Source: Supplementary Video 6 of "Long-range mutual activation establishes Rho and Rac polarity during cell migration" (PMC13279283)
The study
The authors switch on the GTPase Rac or the GTPase Rho with light in a small region of initially unpolarized cells, and follow the response of the other GTPase across the cell. They combine this with mechanical perturbations and modelling.

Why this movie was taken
It is the experiment in which Rho is the GTPase switched on. One human neutrophil-like HL-60 cell carries opto-LARG, a light-recruited Rho activator, and the biosensor Pak-PBD (red on a white background), which binds active Rac and can also bind active Cdc42. The Methods give a light spot of about 1 µm radius at a chosen place, for 90 s; the place and the start of the light in this movie are not stated. Single panel, confocal time-lapse; the printed clock runs from 0 to 176 s. Scale bar 10 µm.

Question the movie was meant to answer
When Rho is activated locally, do the distribution of the Rac biosensor and the shape of the cell change, and if so where and when?

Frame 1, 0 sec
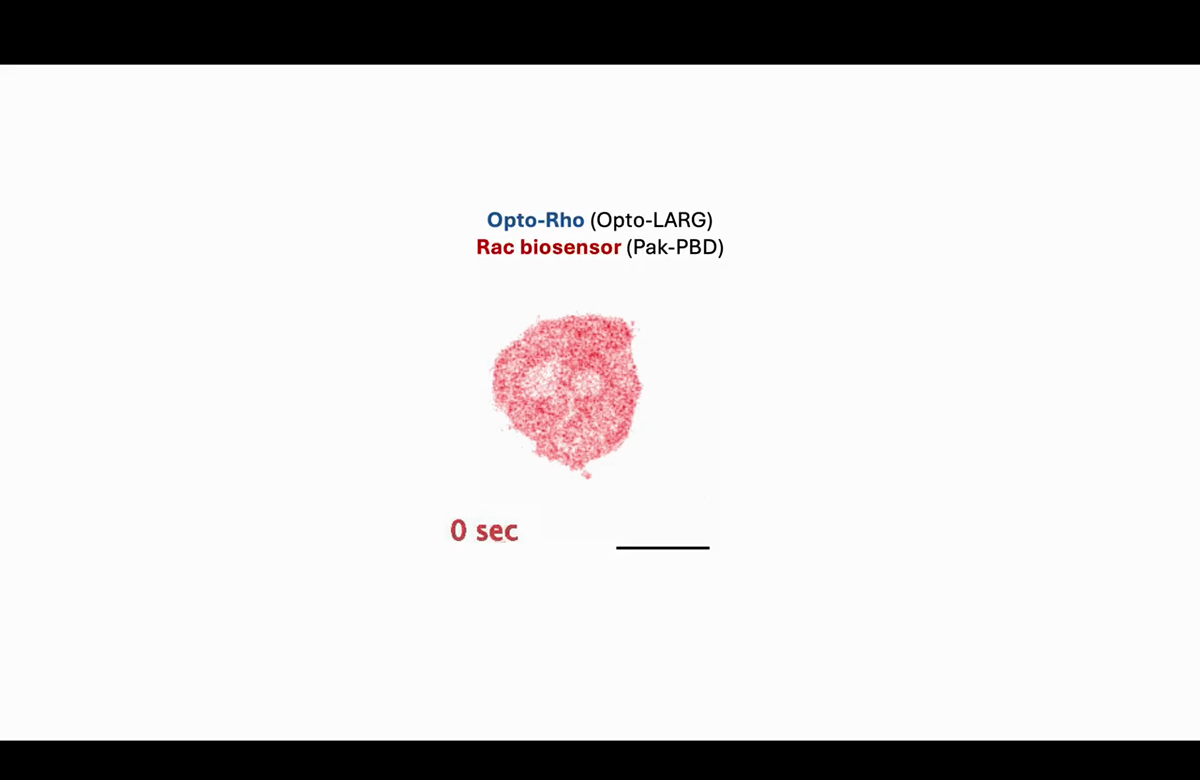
A neutrophil-like HL-60 cell sorts its cortex into a front and a back with two GTPases. Rac-GTP drives branched actin assembly and protrusion, whereas RhoA-GTP, through ROCK and formins, drives myosin II contraction. Earlier work in neutrophils showed that the two programmes oppose each other locally, but they can also be linked over distance through membrane tension, cortical flow or competition for shared components. Here light recruits opto-LARG, a Rho exchange factor, to a small patch of membrane, and Pak-PBD reports where active Rac (or Cdc42) responds: near the patch, far from it, or both.

The cell has no committed front yet. Pak-PBD fills the cytoplasm of a spread, roughly rounded cell about 16 µm across, with no continuous enriched band along any edge; most of this signal is probably unbound sensor. One corner is modestly richer, which could be weak Rac activity or simply thicker cytoplasm. Two pale areas that exclude the sensor are probably lobes of the nucleus. A small tip at the side opposite the richer corner may be a retraction fibre, so slight pre-existing asymmetry is possible. Neither the recruitment site nor the light is visible, so I treat this as the starting state only provisionally.

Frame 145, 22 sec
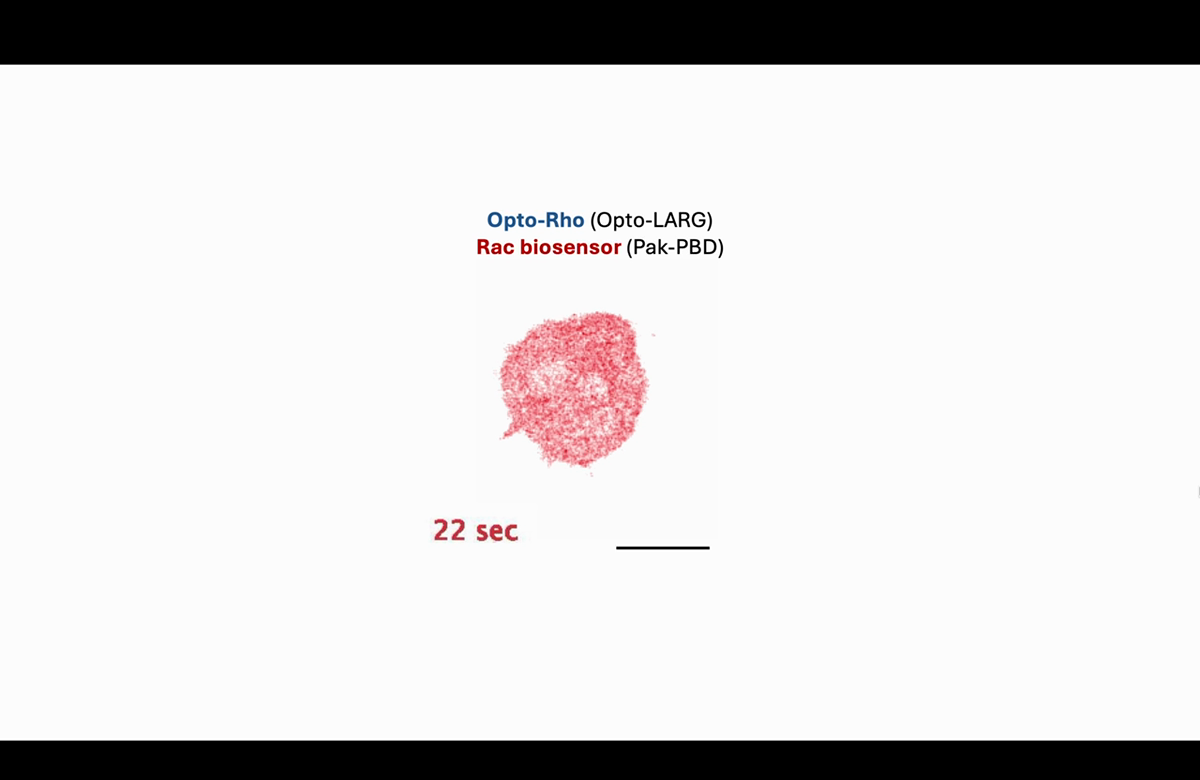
The cell is still unpolarized: its cortex makes small local changes, but no part of it has become a front. Pak-PBD remains spread through the cytoplasm with no continuous enriched band at the margin, so I see no clear redistribution of active Rac. The corner that was already richer stays richer and has become blunter and rounder, which could be weak, local Rac-driven actin assembly or just thicker cytoplasm there.

Fine projections come and go around the edge. The tip opposite that corner shrinks away within about 2 s, a short spike appears at the corner and is soon gone, and a slender projection on another flank is present by 10 s and longer by 22 s. That last one is probably a filopodium or a retraction fibre holding on while the nearby margin withdraws. The quick loss of the first tip weakens my earlier idea that it marked a rear.

No contraction points to a Rho patch, so the light may be off or its effect still too small to see.

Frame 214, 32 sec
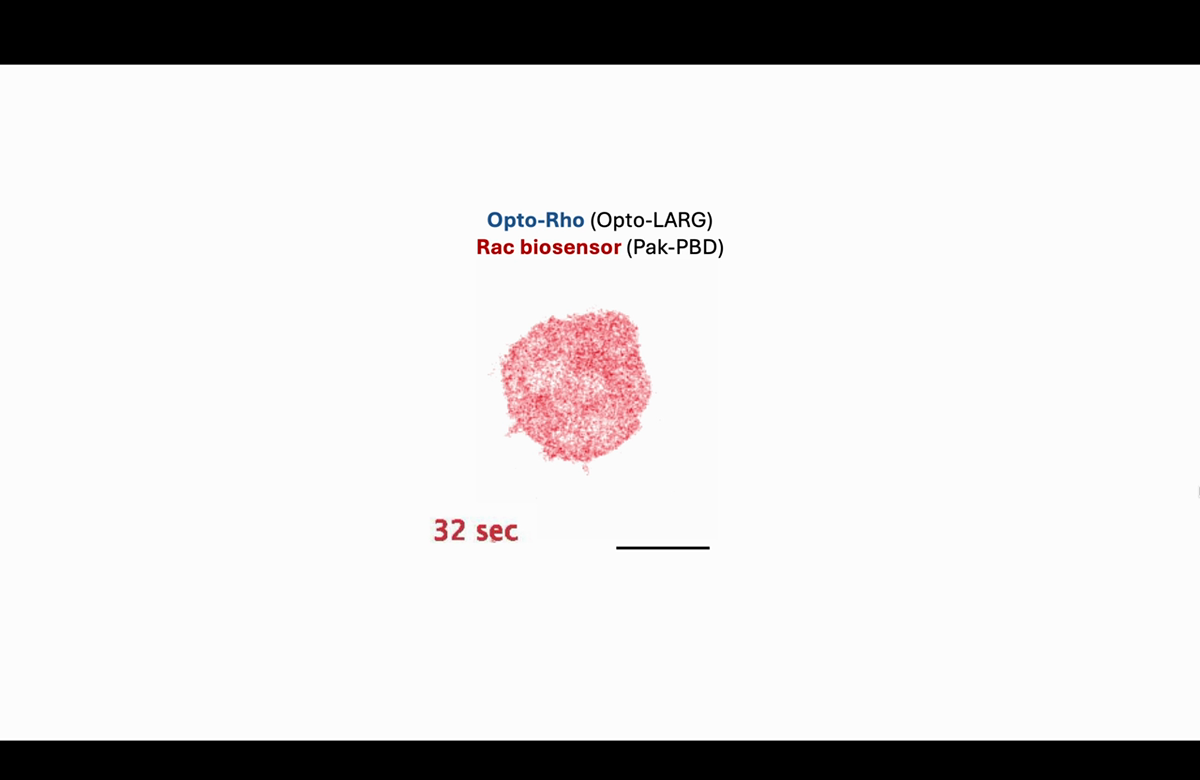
The cell remains unpolarized, and over these 10 s its cortex only exchanges one small projection for another. The slender projection on the flank shortens to a stub by 32 s, while a thin one appears on the neighbouring margin, away from the richer corner, by 26 s and is still there at 32 s. Such turnover fits brief filopodia or retraction fibres, and neither site grows into a broad protrusion, as a Rac-driven front should.

Pak-PBD stays diffuse, with no new band at the edge and no local loss. The richer corner persists with little advance, so it still cannot be told apart from thicker cytoplasm. The pale areas have become less distinct, probably because the nuclear lobes shifted slightly relative to the confocal plane.

No flank draws in steadily as it should if Rho were driving myosin II there. If the light is already on, contraction and any Rac response are still below what this movie can show.

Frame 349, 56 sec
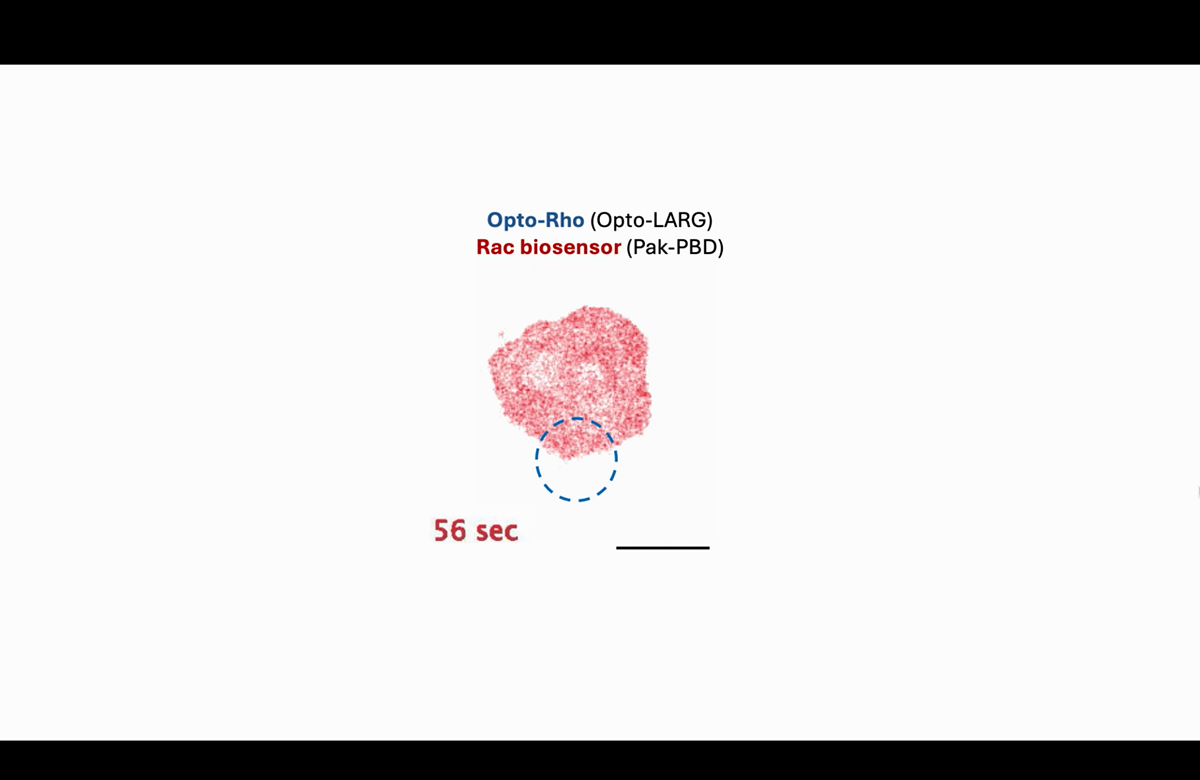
The cell is now probably receiving local Rho activation: a circle marks one margin from 34 s and stays there, which I take as the opto-LARG recruitment site and light-on period. It is drawn about 9 µm across, much larger than the stated spot, so it gives the place rather than the exact illuminated area.

Shape changes before any clear Rac band. By 56 s, a flank away from the site has pushed out about 1.5 µm into a blunt corner, and the margin opposite the site has advanced about 0.5 µm. The illuminated edge creeps inward by only about 0.5 µm, no faster than it did before the light, though it looks narrower, with the neighbouring flank drawn in a little and its stub gone. Mild Rho-driven myosin contraction could produce this, either by pushing cytoplasm outward elsewhere or by favouring actin assembly there; spontaneous shape change remains possible.

Pak-PBD shows no clear loss at the site and no continuous band on the extending margins. The far edge becomes slightly richer relative to the cytoplasm just inside it, from a ratio of about 0.8 before the light to about 0.95 at 56 s. That could be faint Rac activity or simply a thickening edge, so a distant Rac response is not yet established.

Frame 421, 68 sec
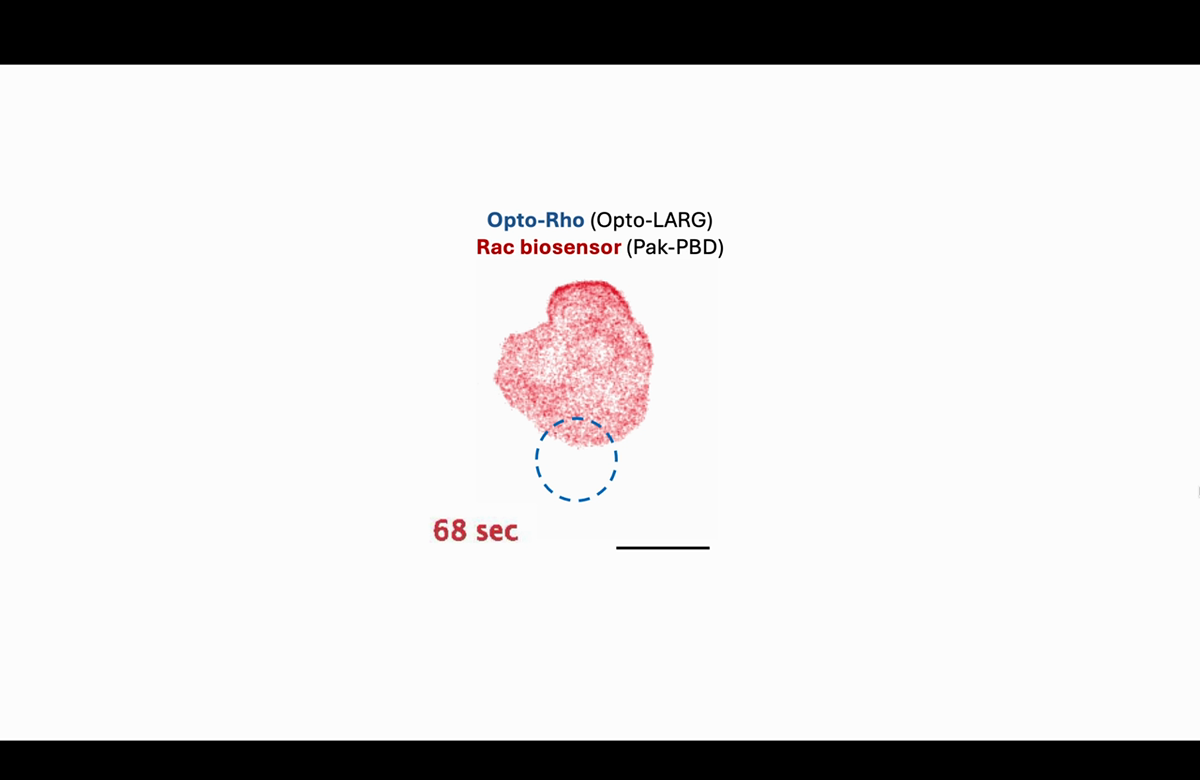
The cell now protrudes almost directly opposite the presumed Rho site, and active Rac (or Cdc42) concentrates there. The far margin hardly moves until 60 s, then within 2 s throws out a rounded, narrow-necked lobe about 5 µm wide and 2.8 µm long. At 1.4 µm/s or more, this is several times faster than the roughly 0.35 µm/s modelled for actin-driven HL-60 lamellipodia (PMC9033267). The new lobe is rich in sensor but has no clear rim. A Pak-PBD band appears along its edge by 64 s and is strong by 68 s, while the lobe widens to about 9 µm with little further advance.

That speed, shape and order suggest a bleb-like bulge, driven by contractile pressure, that Rac then takes over. In confined HL-60 cells, membrane extension likewise precedes Rac activation by about 6–9 s (PMC6805013). The far edge was already slightly richer in sensor by 58–60 s, though, so weak Rac activity may have helped to choose the place. A faint inner arc could be old cortex left behind, or a membrane fold.

The illuminated margin retracts only about 1 µm, nearly all after the lobe has appeared. Visible withdrawal therefore did not push the lobe out; myosin may raise the pressure first, and the rear may give way once cytoplasm can flow into the lobe. Pak-PBD shows no band at this margin. The cell body pales, but whole-cell signal falls too, so this need not be sensor moving to the far edge. The blunt flank corner did not become the protrusion.

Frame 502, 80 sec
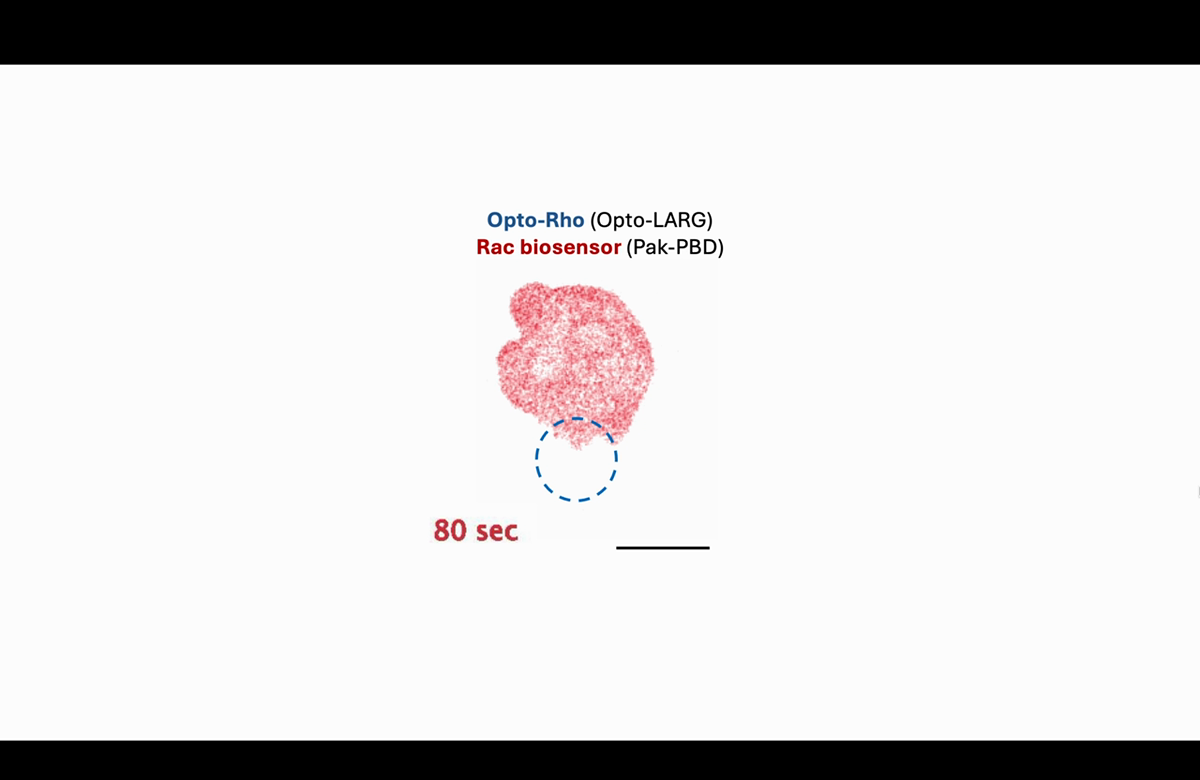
The first protrusion does not become a lasting front: active Rac (or Cdc42) drops along its edge within seconds, and the cell starts a second protrusion beside it. The strong Pak-PBD band breaks into a diffuse cap by 74 s and is almost gone by 80 s, while that margin stalls and broadens into the cell body. So this was a Rac burst of little more than 10 s. Inhibitory feedback on Rac, which acts locally in HL-60 cells (PMC10553818), could end it, as could competition with the new site.

Between 78 and 80 s, a rounded, necked lobe about 4 µm wide emerges from the shoulder of the old one, its tip advancing 3–4 µm within 2 s. It is rich in sensor but lacks a sharp rim, much like the first lobe at 62 s, so it is probably another pressure-driven bulge, although early Rac-driven actin remains possible.

The illuminated margin turns ragged, drawing in between small points that stay put. Rho-driven contraction pulling against remaining adhesions would explain this. Pak-PBD still shows no band there, and protrusion stays confined to the far half.

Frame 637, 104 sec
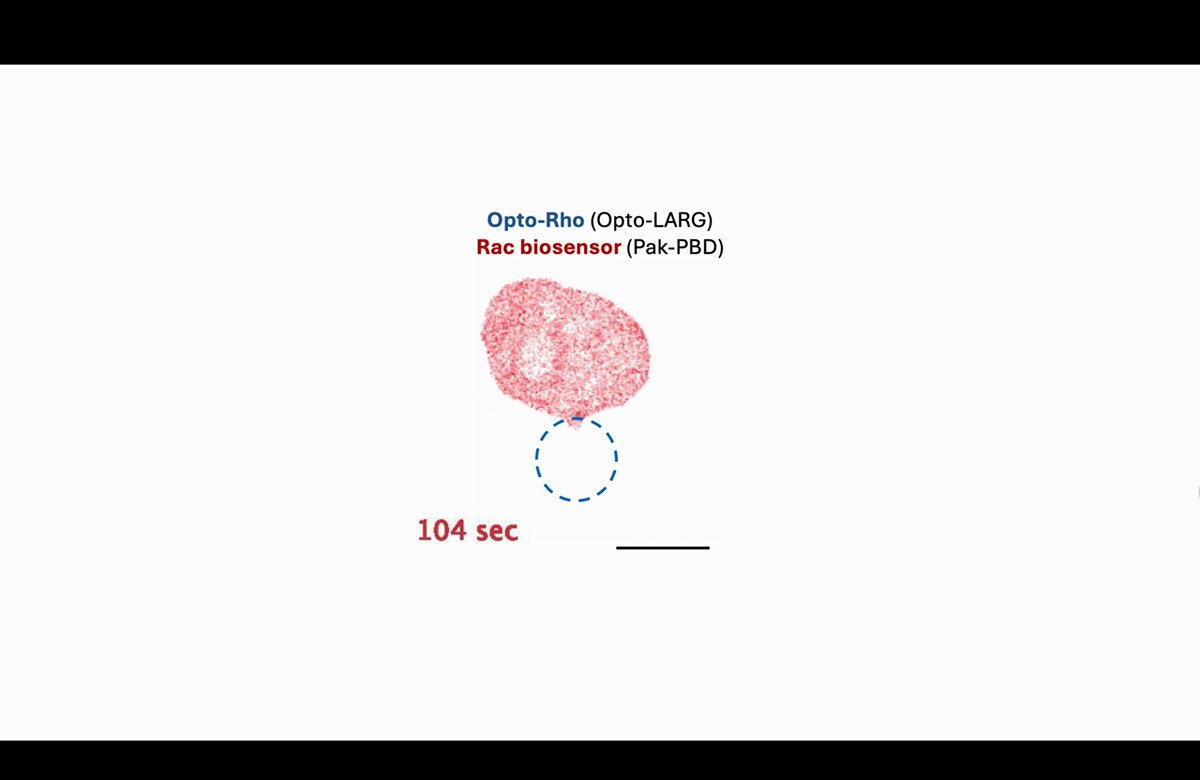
The cell repeats its bulge-then-Rac sequence in the second lobe, while its rear contracts more clearly. By 84 s the lobe swells to about 7 µm across and is rich in sensor throughout, which could partly be organelle-poor cytoplasm. From 86 s Pak-PBD concentrates along its outer edge, strongest at 88–92 s, as the lobe stops advancing, spreads sideways and fills the notch beside it. By 92–94 s the enriched edge also extends along the margin of the first lobe. The enrichment fades by 100 s and is nearly gone at 104 s. A second pulse makes self-limiting Rac activity more likely than mere competition between sites, since no new lobe replaces this one.

The illuminated margin draws in about 2 µm, mostly from 80 to 88 s. This starts as the lobe fills out and continues after its tip has nearly stopped at 84 s, so, as with the first lobe, the rear gives way after the bulge has begun. Rho-driven myosin contraction could do both, raising pressure first and collapsing the rear once cytoplasm has somewhere to go, though relaxed adhesion or pull from the front could contribute. By 104 s this margin has tapered to a small tip, probably a last attachment. Its dense signal is more likely gathered cytoplasm than Rac activity. The cell now has a front–rear direction without a lasting Rac front.

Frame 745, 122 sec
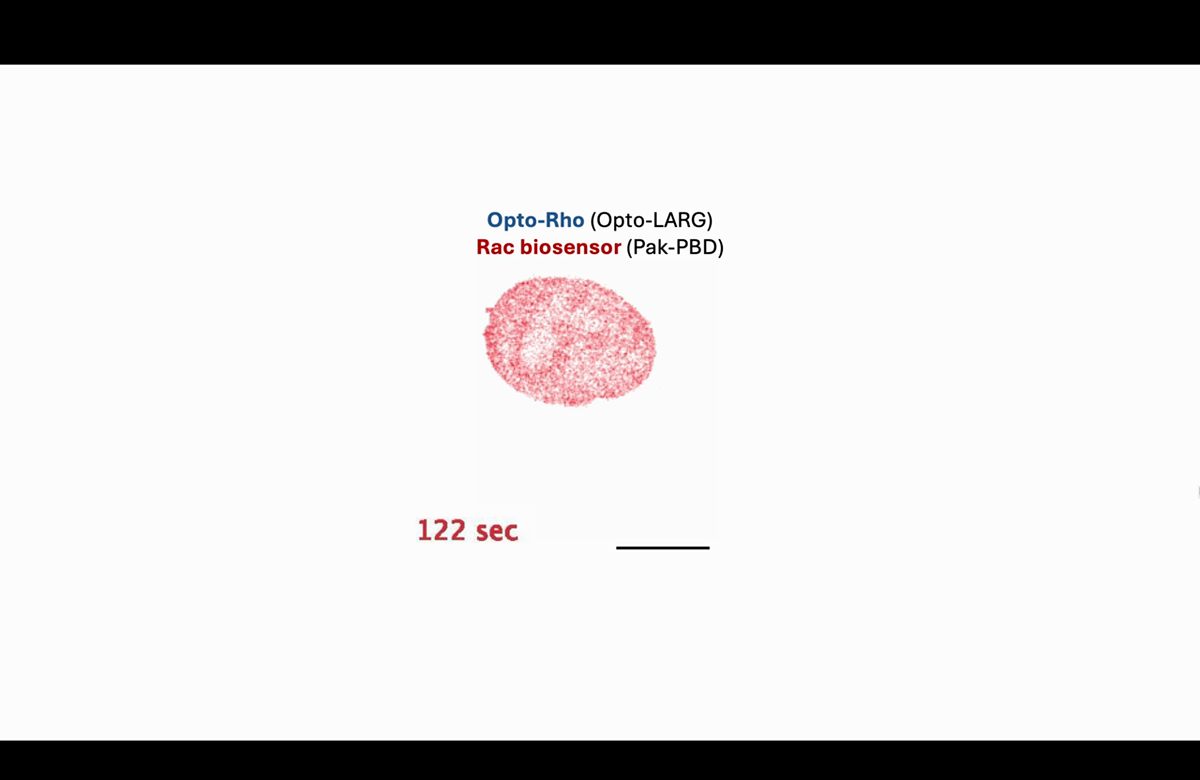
The cell now loses its front–rear shape and rounds into a smooth oval. The tapered rear draws in steadily, about 2 µm at its tip and much less beside it, and is gone by 122 s. The opposite margin does not advance but fills out the shallow notch between its former lobes. This fits a last attachment letting go and cortical tension evening out, rather than another contraction pushing the front forward.

The far margin shows a third, weaker rise of Pak-PBD. It begins on one flank at 108 s, spreads along the whole far edge at 110–116 s, and is nearly gone by 120 s. No lobe precedes it, so this edge can gain active Rac (or Cdc42) without a visible bulge. It again leaves no lasting front. One short projection on a flank is probably a retraction fibre or filopodium.

The site marker lasts until 120–122 s. Its total of about 88 s matches the stated light period, supporting my reading of it as light-on. The cell edge has left the marked area entirely by about 114 s. If the 1 µm spot sits at the centre of the marker, the edge left the spot much earlier, near 66 s, so retraction may have weakened Rho activation well before the light ended.

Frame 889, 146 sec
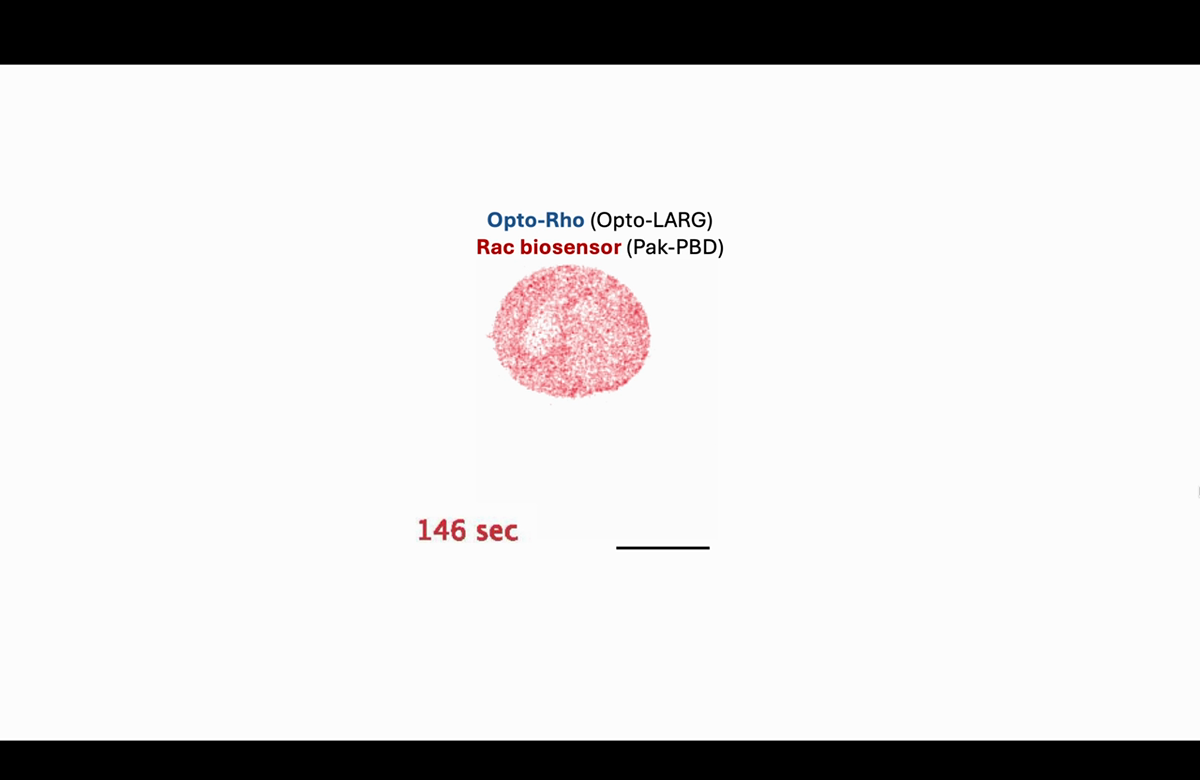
The cell continues to relax toward a near-circular, unpolarized shape, now about 24 s after the presumed end of the light. Its long axis shortens by about 1.8 µm while it widens only about 0.5 µm across, mostly by 142 s, and its footprint shrinks by about 5–6%. This fits a cortex whose tension is evening out, perhaps with some loss of spreading, more than a cell protruding or contracting from one side. The body also shifts about 1 µm further away from the light site, across its long axis, possibly because remaining adhesions hold it unevenly.

Pak-PBD stays largely diffuse. A small sensor-rich bud, about 1 µm wide, stands on one shoulder around 130 s, but it is gone by 136 s without widening into a lobe: perhaps an abortive bleb or a brief Rac-driven ruffle. A thin projection nearby lasts longer and probably is a retraction fibre. The formerly lit margin is now slightly denser than the cytoplasm just inside it, by 10–30%, which is probably a thicker, rounded edge, though weak Rac activity there cannot be excluded.

The absence of large Rac bursts after light-off is consistent with their needing local Rho activity, but the strong ones had already faded before the light ended, so self-limitation remains equally possible.

